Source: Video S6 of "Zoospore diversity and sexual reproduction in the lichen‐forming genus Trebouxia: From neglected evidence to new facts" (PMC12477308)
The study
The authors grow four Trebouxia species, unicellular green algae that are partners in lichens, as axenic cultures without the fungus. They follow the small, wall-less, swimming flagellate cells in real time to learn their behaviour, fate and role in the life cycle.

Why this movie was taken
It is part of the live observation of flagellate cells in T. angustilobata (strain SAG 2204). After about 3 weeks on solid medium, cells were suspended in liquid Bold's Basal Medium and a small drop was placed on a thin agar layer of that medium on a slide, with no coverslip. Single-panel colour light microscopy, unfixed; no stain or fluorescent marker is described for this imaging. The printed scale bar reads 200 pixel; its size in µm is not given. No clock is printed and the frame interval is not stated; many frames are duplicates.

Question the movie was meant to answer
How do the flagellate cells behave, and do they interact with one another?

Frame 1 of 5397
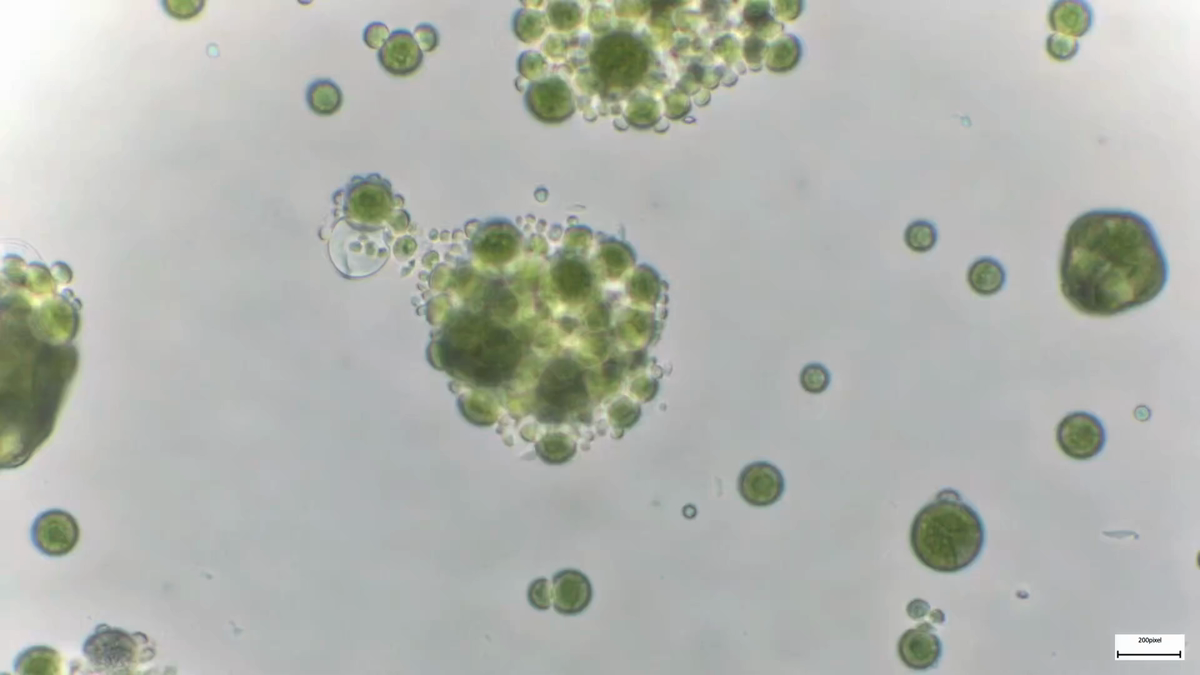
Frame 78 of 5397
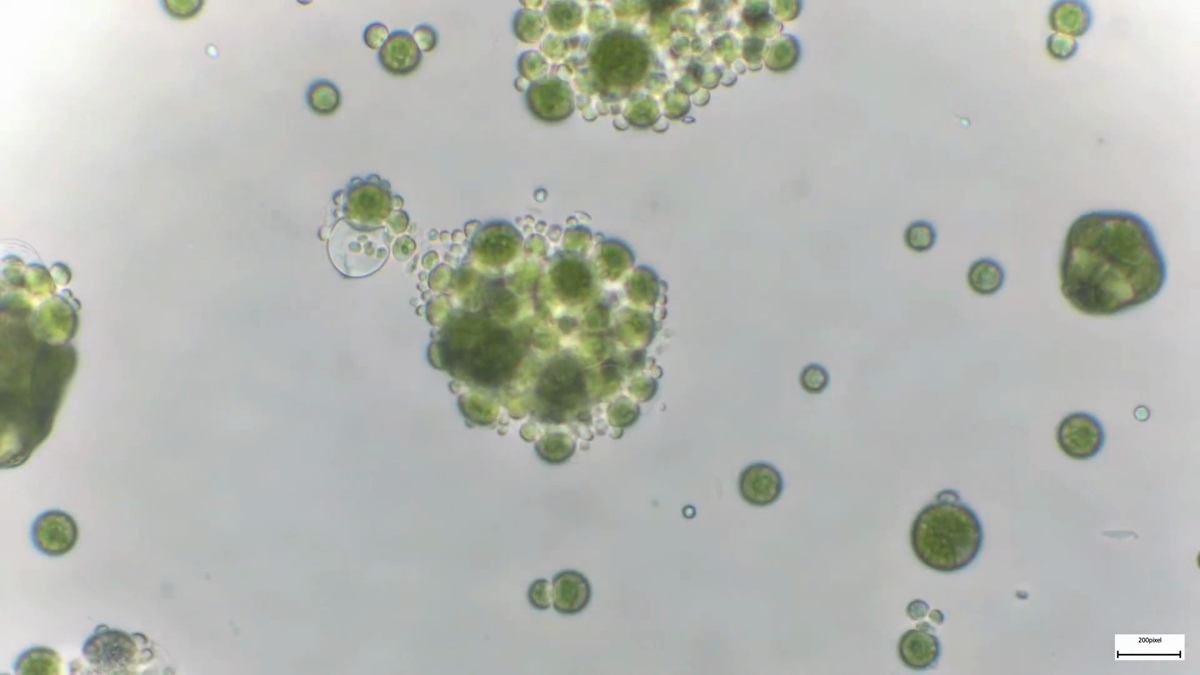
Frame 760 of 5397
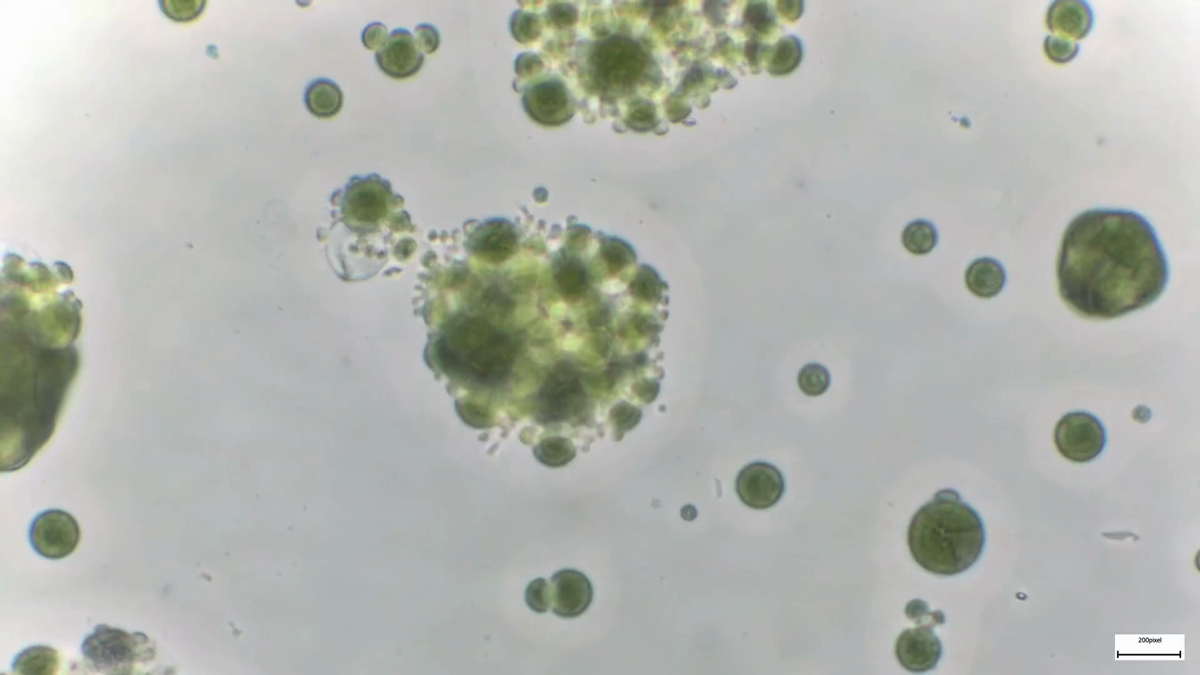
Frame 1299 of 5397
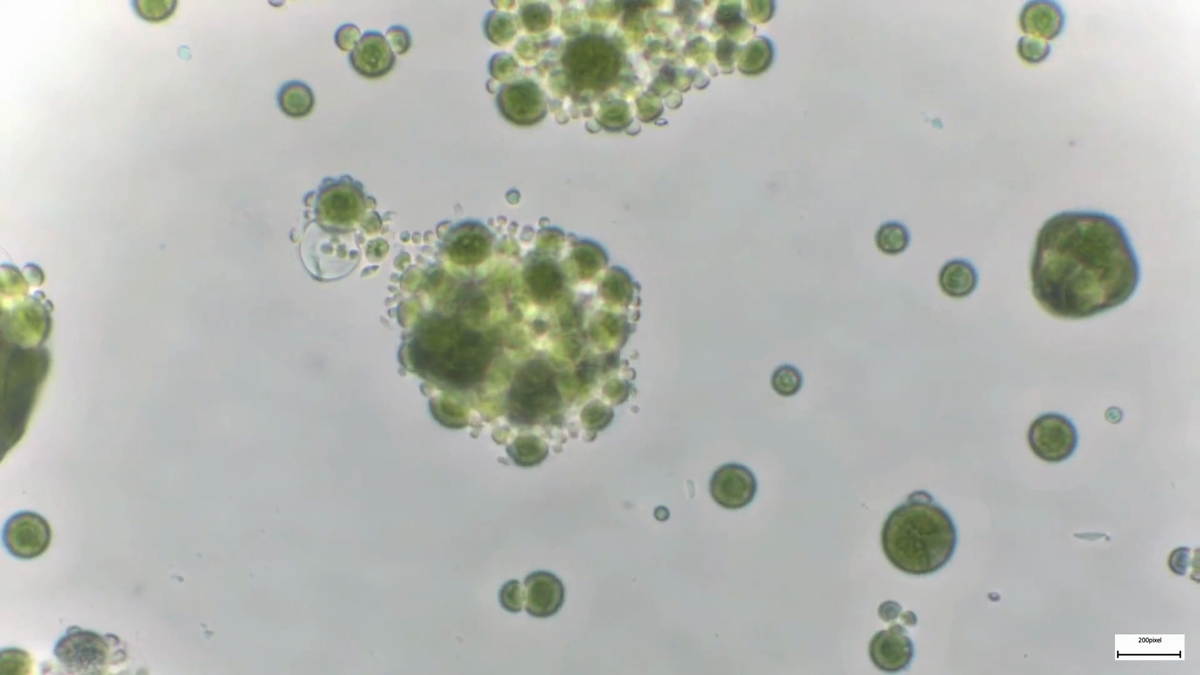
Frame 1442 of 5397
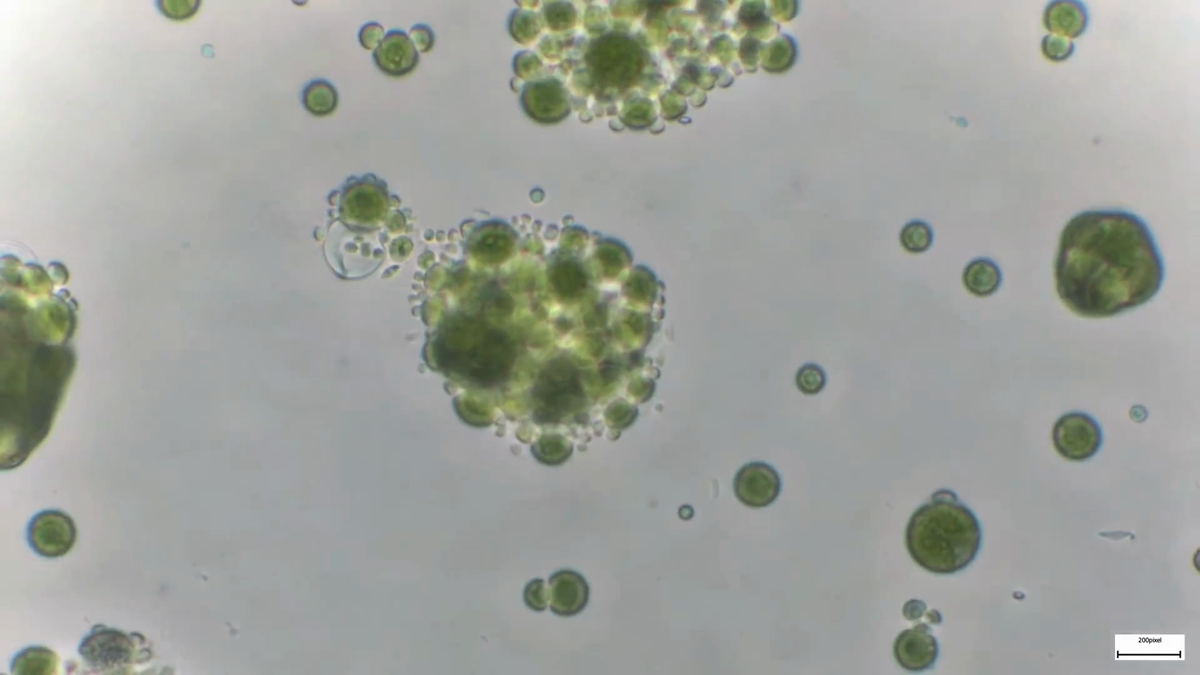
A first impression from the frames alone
Swimmers patrol a narrow zone around walled cells and never cross the open field. Slender bodies are seen within about a body length of the colony or its satellites, moving both ways along the edge. None crosses the wide open field or appears beside the solitary walled cells. A thin liquid film on agar, deeper only as a meniscus around cells, would confine them physically; attraction to the colony is the alternative. In a lichen or on bark, film confinement would keep gametes or zoospores close to their parent colony and favour local encounters.

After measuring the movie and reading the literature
Algal swimmers probably penned in puddles around colonies
In this movie the swimming cells of a lichen alga stay in narrow, smooth-edged stretches around one clump, probably because liquid deep enough to swim in is held there as a puddle; in one other movie captioned as the same species, they cross open ground.

The tests that would settle the cause (deeper liquid over the same colony, inert beads, measured film depth) cannot be run on these files, and the one shape test available did not decide. What follows is a confirmed pattern with a probable cause.

Trebouxia makes small wall-less swimmers. In this movie they keep to smooth-edged stretches along one central colony, the neck to its satellite, and pores between cells. In 360 usable frames, movers appear in 360 at the lower-left and top margins, and in none in an open-field box or at the upper colony rim. The left colony rim has 2 and two solitary cells 0 and 1. The absence is meaningful: a swimmer's signal pasted into the open field was found 200 times of 200. Two stretches of the same colony's margin were never visited, so the swimmers do not patrol the whole rim.

The lower-left edge ignores the bumps of the colony: its radius stays within 121-130 px while the cell outline varies 89-129. This suggests a liquid surface, but no outline can be seen in this movie, and distance to a filled-in outline was hardly less variable than distance to the cells.

The other movies lean the same way in 4 of 5. S7 and S8 show smooth, somewhat wider envelopes. In S1 closed lines surround the colony and even solitary cells before release, and released zoospores spread within the colony's line, stopping well short of it in places. In S2 zoospores reach a second colony and circle off its cells, roughly within a curved outline. Cells inside and outside these lines were not counted. In S5, captioned as the same species, swimmers cross open ground and change focus, so closeness to cells is not fixed behaviour. S5's activity figure (20 % beyond 30 px against 0.04 %) includes noise and differs in sampling; the frames are the evidence. That S5 is deeper is inferred.

I put liquid confinement at 0.75 and attraction at 0.13; they could act together. The paper already says the agar layer restricts the zoospores' area without affecting mobility, and its protocol calls movement spatially confined. Film thickness limiting swimming is known in bacteria. What is left is the colony-scale pattern and the contrast with S5. It is a sensible example of a known effect, partly built into the method, and a caution: gamete meetings inside such pens cannot be read as mate-seeking. The extension to lichens or bark is untested.

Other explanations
1) Attraction to the colony, chemical or surface, about 0.13: explains closeness. Against: the bridging edge, the two unvisited stretches of the same margin (0/360 each), zoospores well off the cells in S2, free movement in S5. S5 swimmers could be a different stage or physiological state, and attraction could act together with confinement. 2) Hydrodynamic wall-following, about 0.06: some bodies lie along the edge; it does not explain why none leaves. 3) Mucilage or gelatinous sheath as the boundary, about 0.04: the paper reports a sheath around released clusters, but lines also surround solitary cells in S1; no stain tests it. 4) Missed swimmers, drift, focus or splice artefact, about 0.02: 200/200 pasted swimmers found, shifted and blurred frames dropped.

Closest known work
Nearest opened: PMC12477308 (source) and its protocol PMC12835649 (passages opened), which says 'the movement of the cells is spatially confined without compromising their viability'. Same: the agar slide confines the swimmers. Left as new: the per-colony scale, the smooth edge, unvisited margin stretches, and the contrast with S5. PMC4725831 (passages opened): film thickness, capillary pinning and connection of wet patches limit bacterial swimming; same principle, different organism and surface. PMC6824842 (abstract only): microdroplets form around bacterial aggregates by capillary pinning; survival, not swimming. PMC8758135 and PMC9683786 (abstracts only): Chlamydomonas under artificial confinement.

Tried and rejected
Closing-radius test of fillet edge versus constant distance: inconclusive. Background-flattened image to reveal a meniscus in the main movie: not usable as proof. First activity maps of other movies returned nothing, redone. Check of every kept frame did not run; the call budget is spent, so no missing test could be added at this revision. Speed and direction statistics, including 'moving both ways', not measured: every ninth frame, no clock.

